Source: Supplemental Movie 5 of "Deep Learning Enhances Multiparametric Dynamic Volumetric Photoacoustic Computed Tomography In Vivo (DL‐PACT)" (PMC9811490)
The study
The authors image living animals with a 1024-element hemispherical ultrasound array that detects sound from laser-heated absorbers such as haemoglobin. They train a 3D neural network on rat images taken at 900 nm to predict full-array images from a 256-element subset, and test it in several kinds of imaging.

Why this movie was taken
It is the label-free functional brain imaging test. The cortical region of an isoflurane-anaesthetised young Sprague Dawley rat is imaged at 750 and 850 nm while the inhaled gas is switched. Haemoglobin oxygen saturation (sO2) is calculated by spectral unmixing and shown as maximum amplitude projections, blue (0) to red (1). Left, full view (1024 elements); middle, cluster view (256 elements, extracted from the same data); right, network prediction from the cluster view. The central vessel is the superior sagittal sinus. Below, mean sO2 over a vessel mask for each version; the complete plot is always drawn and a yellow bar marks the current time. Printed gas periods: 90% O2 at 0–40 s, 10% O2 at 40–160 s (grey), 90% O2 at 160–240 s. The clock runs 0–240 s. No scale bar is printed.

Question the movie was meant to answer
How does sO2 in the cortical vessels behave during the gas changes, and how do the three versions compare?

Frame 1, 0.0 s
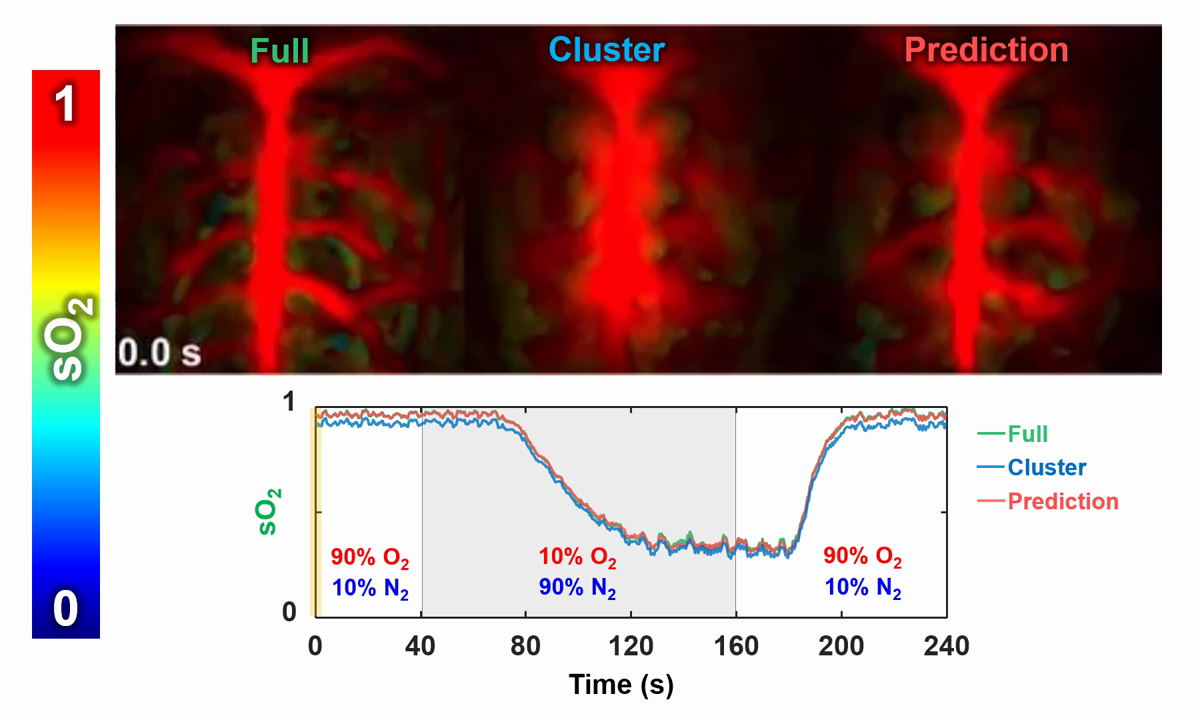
The blood draining this anaesthetised rat's cortex is almost saturated with oxygen, as expected of an animal breathing 90% O2. Haemoglobin inside red cells provides both the contrast and the measurement, because its oxygenated and deoxygenated forms absorb 750 and 850 nm light differently. In the full view, paired cortical veins curve in from both hemispheres to join the superior sagittal sinus, which forks at one end, probably at the confluence with the transverse sinuses.

Venous saturation reflects arterial supply, blood flow and tissue oxygen use. The mask mean is about 0.96, high for veins, which in other work usually sit nearer 0.6–0.7. Hyperoxia adds oxygen, and isoflurane typically dilates cerebral vessels and lowers neuronal demand, so little oxygen is probably extracted; unmixing without full correction for light attenuation could also inflate the value. Low-sO2 patches between veins are faint and probably unmixing noise, not hypoxic tissue.

The switch to 10% O2 will test how fast falling lung oxygen reaches cortical blood, and whether it reverses. The cluster view blurs the sinus, loses most tributaries and reads slightly lower, around 0.92; the prediction recovers the larger veins and nearly matches the full-view mean.

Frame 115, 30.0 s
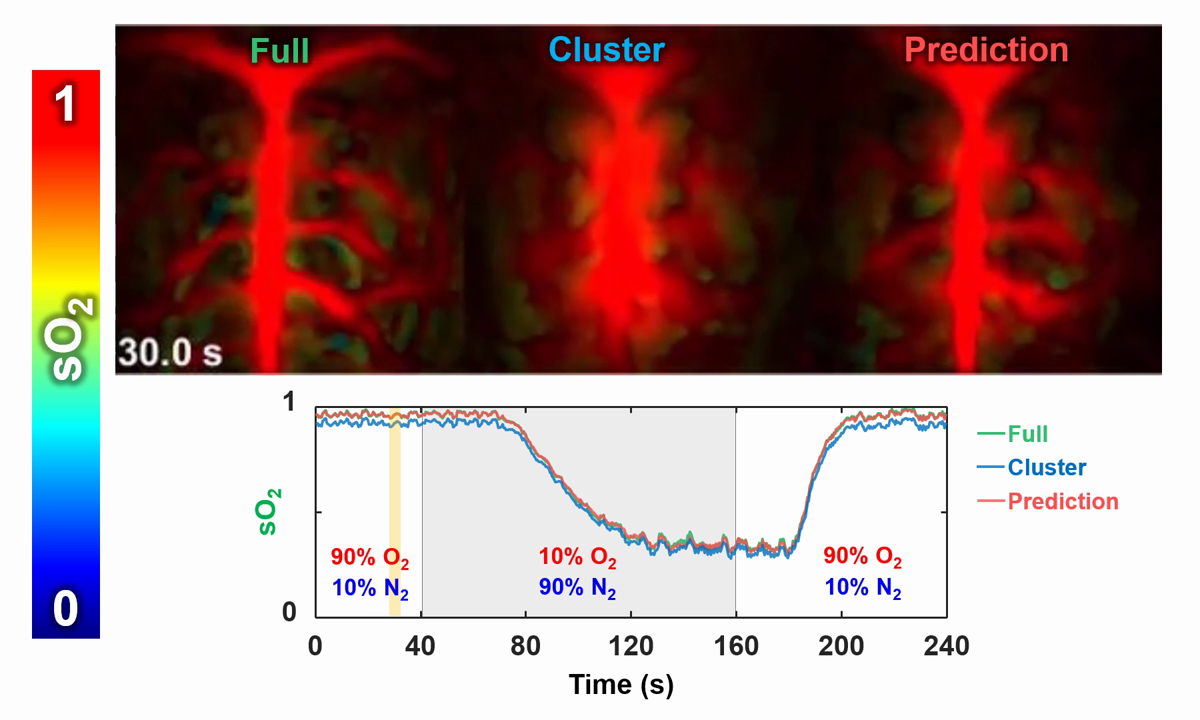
The cortical circulation holds a steady state through these 30 s of 90% O2: oxygen delivered by arterial blood and oxygen taken up by the tissue stay in balance, so venous haemoglobin leaves the cortex at an unchanged saturation. The sinus and its tributaries keep the same high sO2, and the full-view mean stays near 0.96 with ripple of only about 0.01–0.02. That ripple could be breathing, small flow fluctuations or laser variation; the plot cannot separate them. The stable baseline means that a sustained fall larger than this after the gas switch can be attributed to hypoxia rather than to drift in anaesthesia or measurement.

One correction: the low-sO2 patches between veins largely keep their positions, so they are not purely random noise. A consistent unmixing error where haemoglobin signal is weak, or small less-oxygenated vessels, fits better. The cluster view's deficit of about 0.03–0.04 is also steady, suggesting a reconstruction bias, while the prediction continues to overlap the full view.

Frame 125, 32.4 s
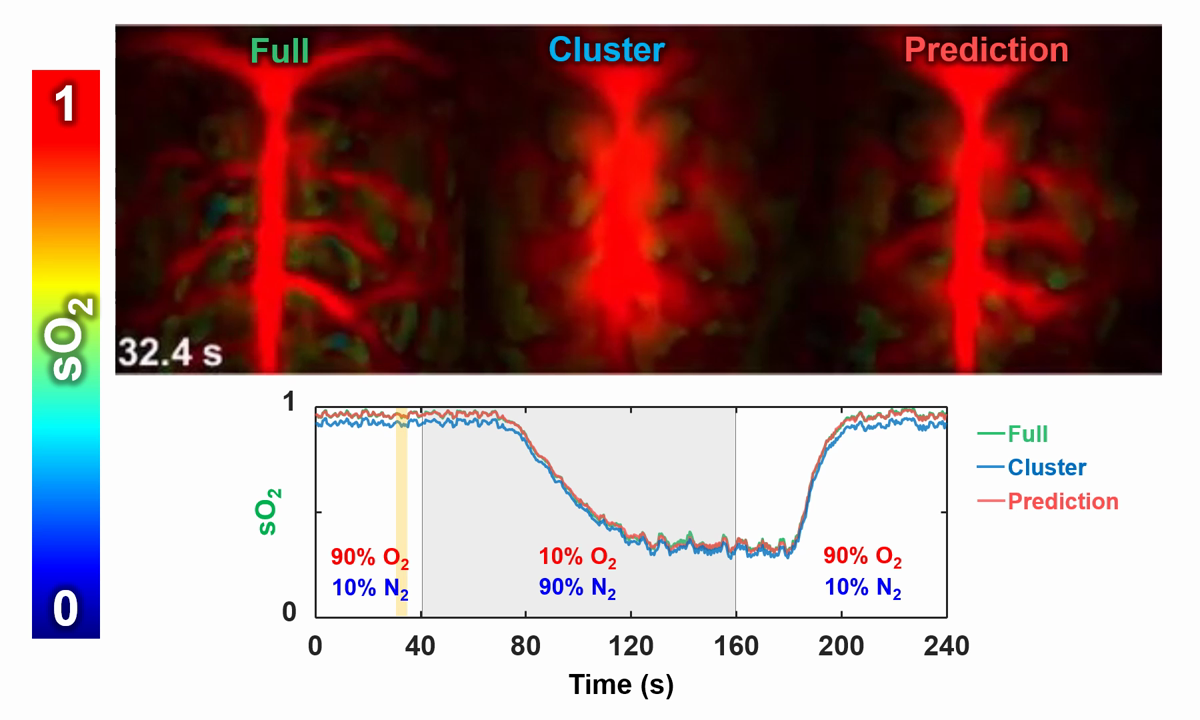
The cortical circulation stays in its hyperoxic steady state. The rat is still breathing 90% O2, and over these 2.4 s the sinus and its tributaries keep the same high sO2, with the full-view mean near 0.96 and no trend beyond the usual ripple. Oxygen supply and tissue uptake therefore remain matched, and nothing precedes the gas switch due at 40 s.

In the full view the sinus and some tributaries look slightly thinner at the end of the interval, but this should not be read as venous constriction: it appears within about 0.4 s, the mean sO2 does not shift with it, and the prediction shows no matching narrowing. A small breathing movement or an image-processing effect is more likely. The low-sO2 patches between veins again stay in place, which supports the earlier correction that they are not purely random noise, though it still does not separate unmixing error from small, less-oxygenated vessels.

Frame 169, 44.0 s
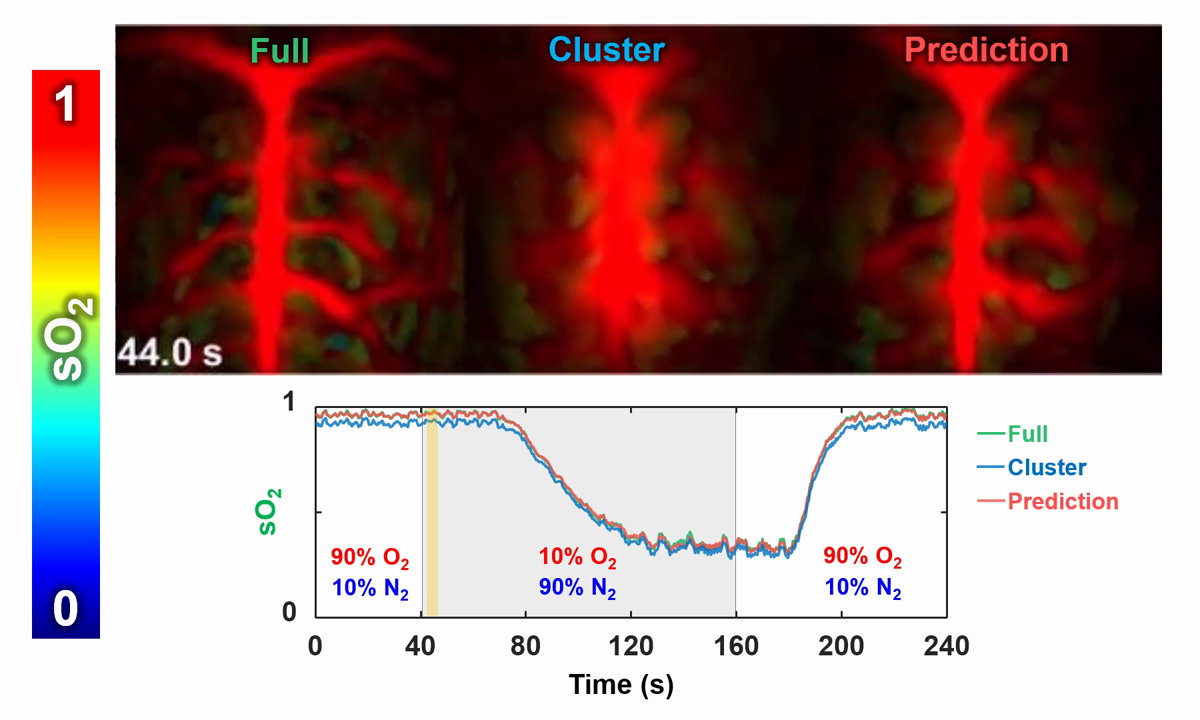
The inspired gas drops to 10% O2 at 40 s, but 4 s later the cortical venous blood has not responded: the sinus and its tributaries keep their high sO2, and the full-view mean stays near 0.96 within its usual ripple. Low-oxygen gas must first flush the tubing and nose cone, then dilute lung oxygen over several breaths, before the blood crosses the heart and cortex to these veins. Haemoglobin also buffers the start, because arterial oxygen pressure can fall a long way from hyperoxic levels before saturation drops.

The plot shows no clear decline until about 70–75 s. Lung washout and circulation in a small rat usually take seconds, so slow gas delivery probably accounts for much of that lag.

The sinus's apparent width varies back and forth without a trend, which further weakens any reading of constriction. The cluster view's deficit and the prediction's overlap with the full view are unchanged.

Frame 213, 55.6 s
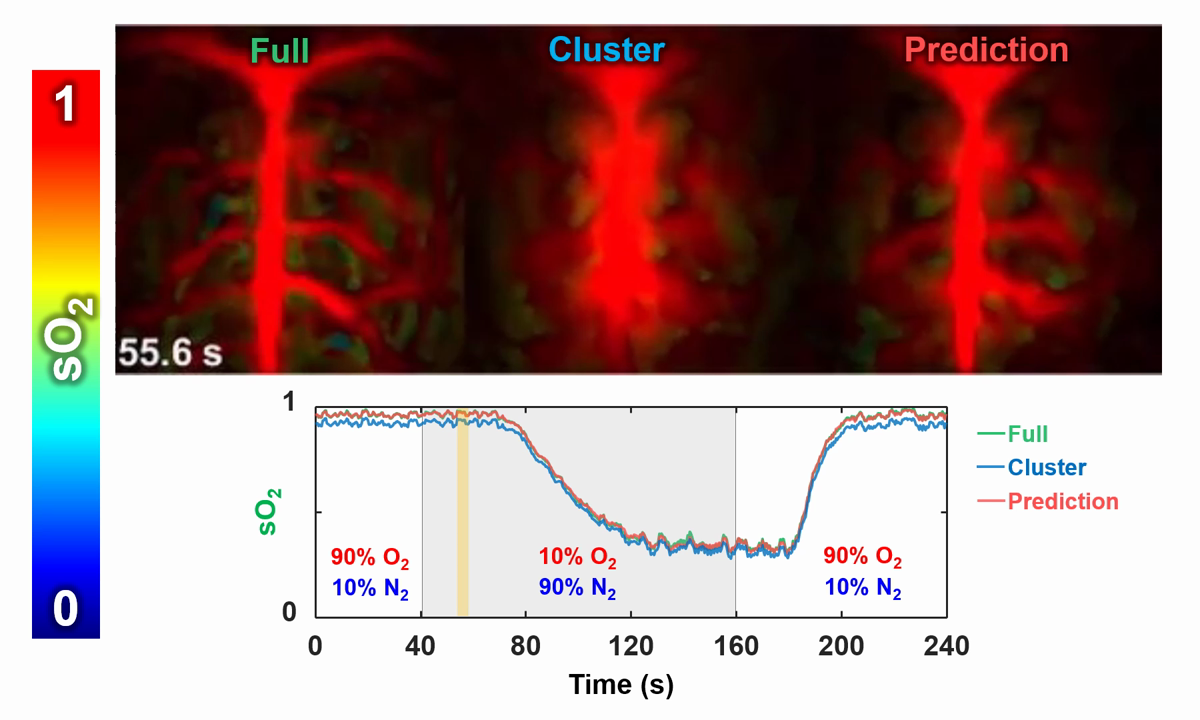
The cortical veins still carry hyperoxic-level blood 15.6 s after the switch to 10% O2. The sinus and tributaries keep their high sO2, and the full-view mean stays near 0.96 with no trend beyond its ripple.

This silence suggests that lung oxygen has probably not fallen far yet. The earlier point about haemoglobin buffering needs narrowing, because it protects arterial saturation better than venous. As arterial oxygen pressure falls from hyperoxic levels, plasma loses dissolved oxygen, so tissue with unchanged demand and flow must unload more from haemoglobin. By a rough estimate that would lower venous sO2 by several hundredths, more than the ripple seen here. A compensating rise in blood flow, or poor sensitivity near full saturation, could hide this.

The complete plot also shows recovery starting only about 20 s after oxygen returns at 160 s. A delay in both directions fits slow gas delivery plus lung and circulation transit. The three versions keep their earlier relationship.

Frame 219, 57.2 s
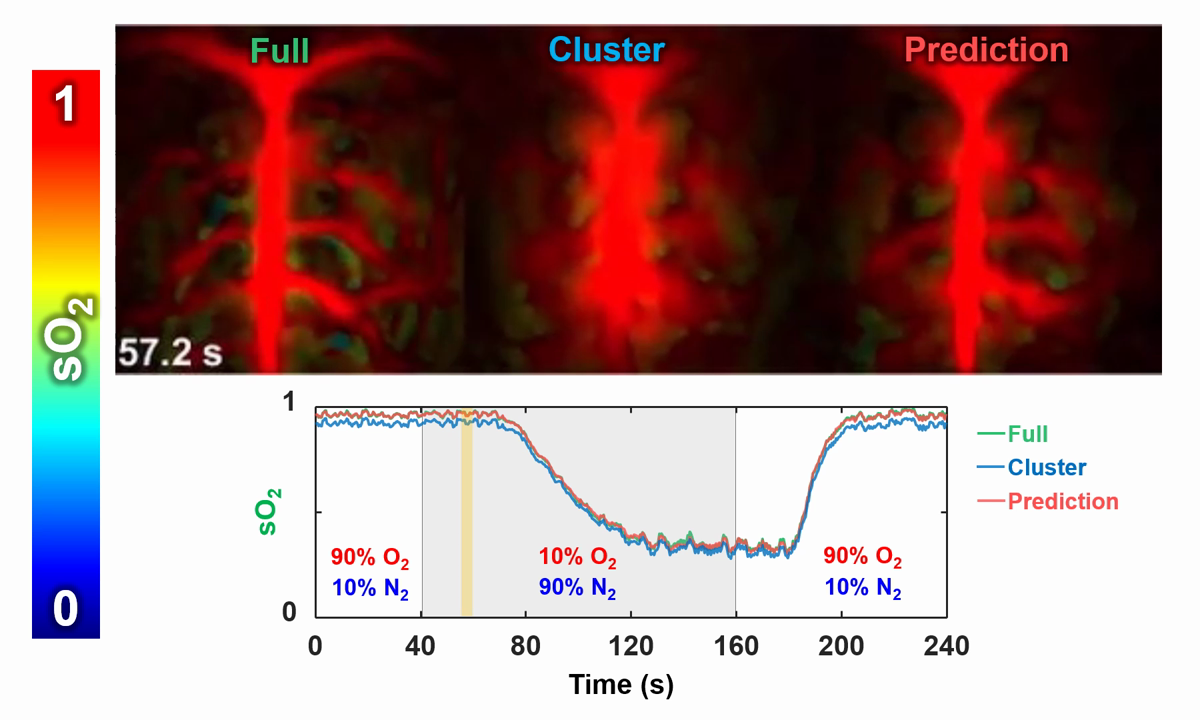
The cortical circulation still shows no response 17 s after the switch to 10% O2. The sinus and its tributaries keep their high sO2, and the full-view mean stays near 0.96 within its ripple, so the blood reaching the cortex is probably still well oxygenated.

Some low-sO2 patches and vein edges in the full view look slightly stronger by the end of the interval, most clearly beside the curved tributaries. This is weak evidence for tissue desaturating first. The patches were there before the gas switch, the change is close to their usual flicker, and the prediction shows no clear counterpart. Blood typically crosses the rat cortex in a second or two, so a real capillary desaturation should soon lower venous sO2, yet the plotted mean holds for more than 10 s longer. A small change in weak haemoglobin signal or in unmixing is more likely.

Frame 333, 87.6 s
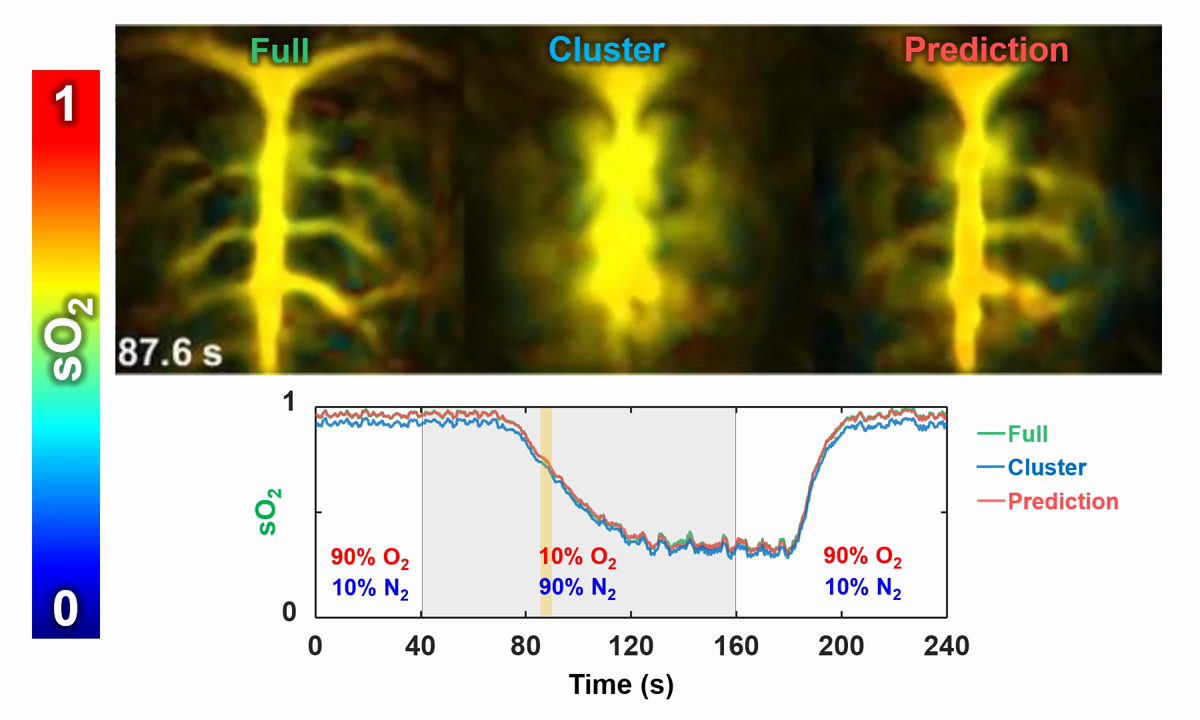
The cortical circulation has begun to desaturate: arterial blood is probably now bringing less oxygen while tissue keeps extracting it, so each red cell leaves the cortex with less. The veins hold their hyperoxic sO2 until about 70 s, slip slightly by 72.8 s, then fall quickly, with the full-view mean dropping from about 0.96 to roughly 0.74 by 87.6 s. The slow start and steeper fall fit haemoglobin leaving the flat top of its dissociation curve as lung oxygen washes out. In other work hypoxia dilates cerebral vessels; the frames show no sustained widening so far, and flow is not measured.

The low-sO2 patches stay within their usual flicker until the veins fall, weakening the tissue-first idea further. Tributary segments beside the sinus fall with it, but their distal ends and the arms of the confluence trail by about 2 s. Upstream blood should not change later than the sinus it feeds, so weak signal or overlapping vessels probably explain this better than physiology.

Read against the printed scale, the sinus stands near 0.63, about 0.1 below the plotted mean, so absolute values need caution. The cluster deficit narrows slightly, while the prediction follows the mean but leaves the sinus and one tributary slightly too oxygenated.

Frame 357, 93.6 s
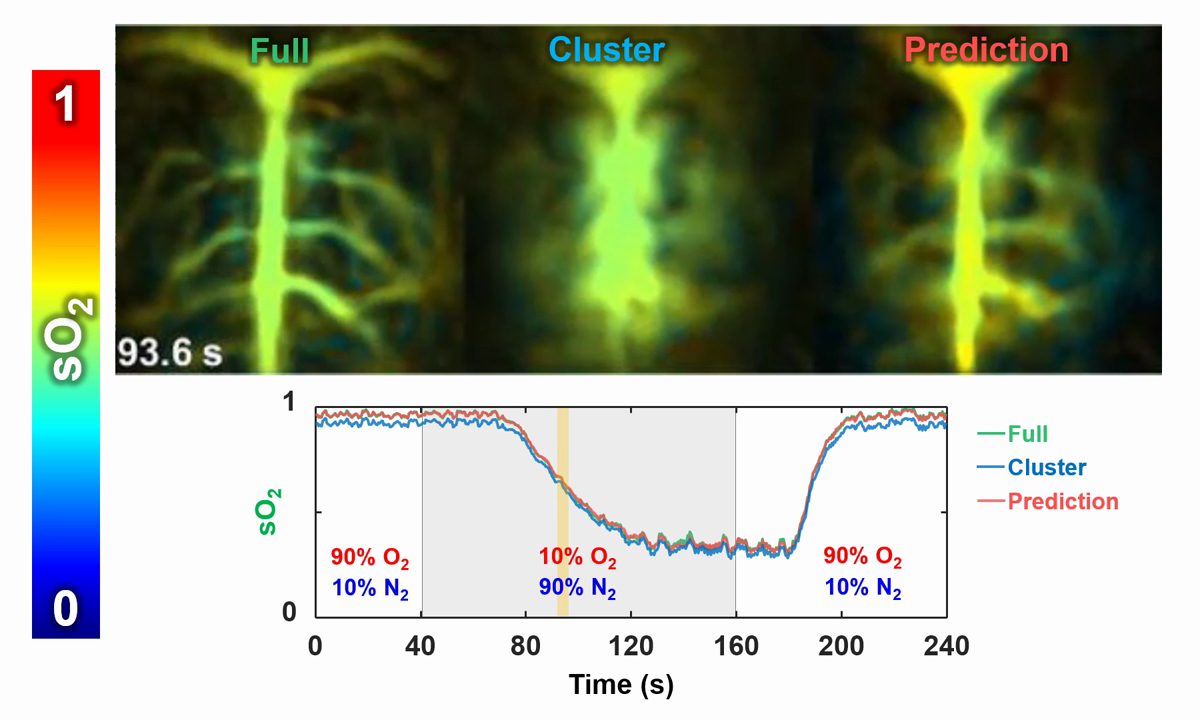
The cortical venous blood keeps losing oxygen at a nearly constant pace, about 0.015 per second, with the full-view mean falling from about 0.74 to 0.65 in 6 s. Haemoglobin is probably now on the steep part of its dissociation curve, where a small drop in oxygen pressure releases a lot of oxygen. That helps tissue keep extracting oxygen as arterial supply falls, but leaves less in reserve. The veins show no sustained widening, though flow could still be rising unseen.

The tributary segments near the sinus continue to read as low as, or slightly below, the sinus itself, which fits drainage order. Their distal ends and the confluence still read a few hundredths higher, so weak signal or overlapping vessels remain likely there. The patches between veins strengthen slightly, perhaps small vessels desaturating too.

The cluster mean stays about 0.03 low. The prediction matches the full-view mean but leaves the sinus about 0.05 more oxygenated than the full view on the map scale, a local error the average conceals.

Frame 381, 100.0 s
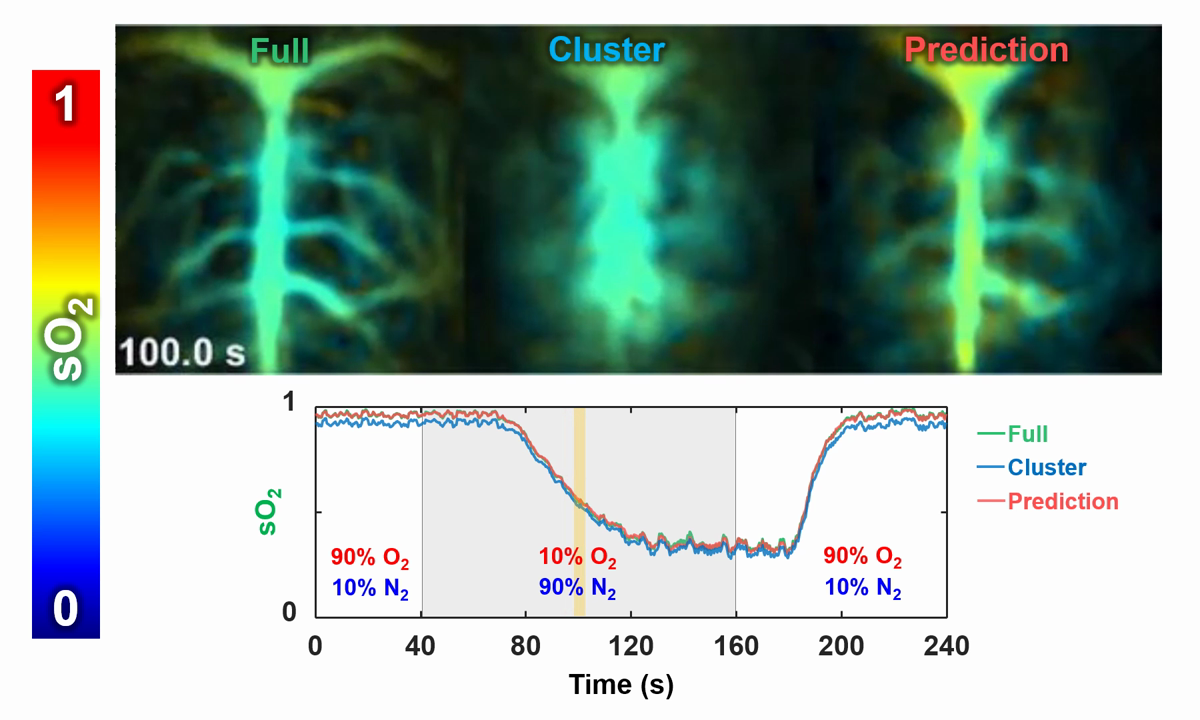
The cortical circulation keeps losing oxygen at an unchanged pace: the full-view mean drops from about 0.65 to 0.55 over 6.4 s, still close to 0.015 per second. Lung and arterial oxygen are therefore probably still falling toward the 10% O2 level, with no sign yet of a new balance. If the plotted values are accurate, nearly half the venous haemoglobin is now deoxygenated, so oxygen pressure is a little above its P50, typically in the high 30s of mmHg in rats.

The tributary segments near the sinus read slightly below it, while the confluence and lateral branches stay higher. The confluence resembles the mid-sinus about 4 s earlier, probably too long for transit alone, so mixing with better-oxygenated blood or an unmixing bias is more likely. Areas between veins also darken toward low sO2, fitting small-vessel desaturation.

The prediction matches the mean but leaves the sinus clearly too oxygenated, by about 0.08 on the map scale, a widening local error.

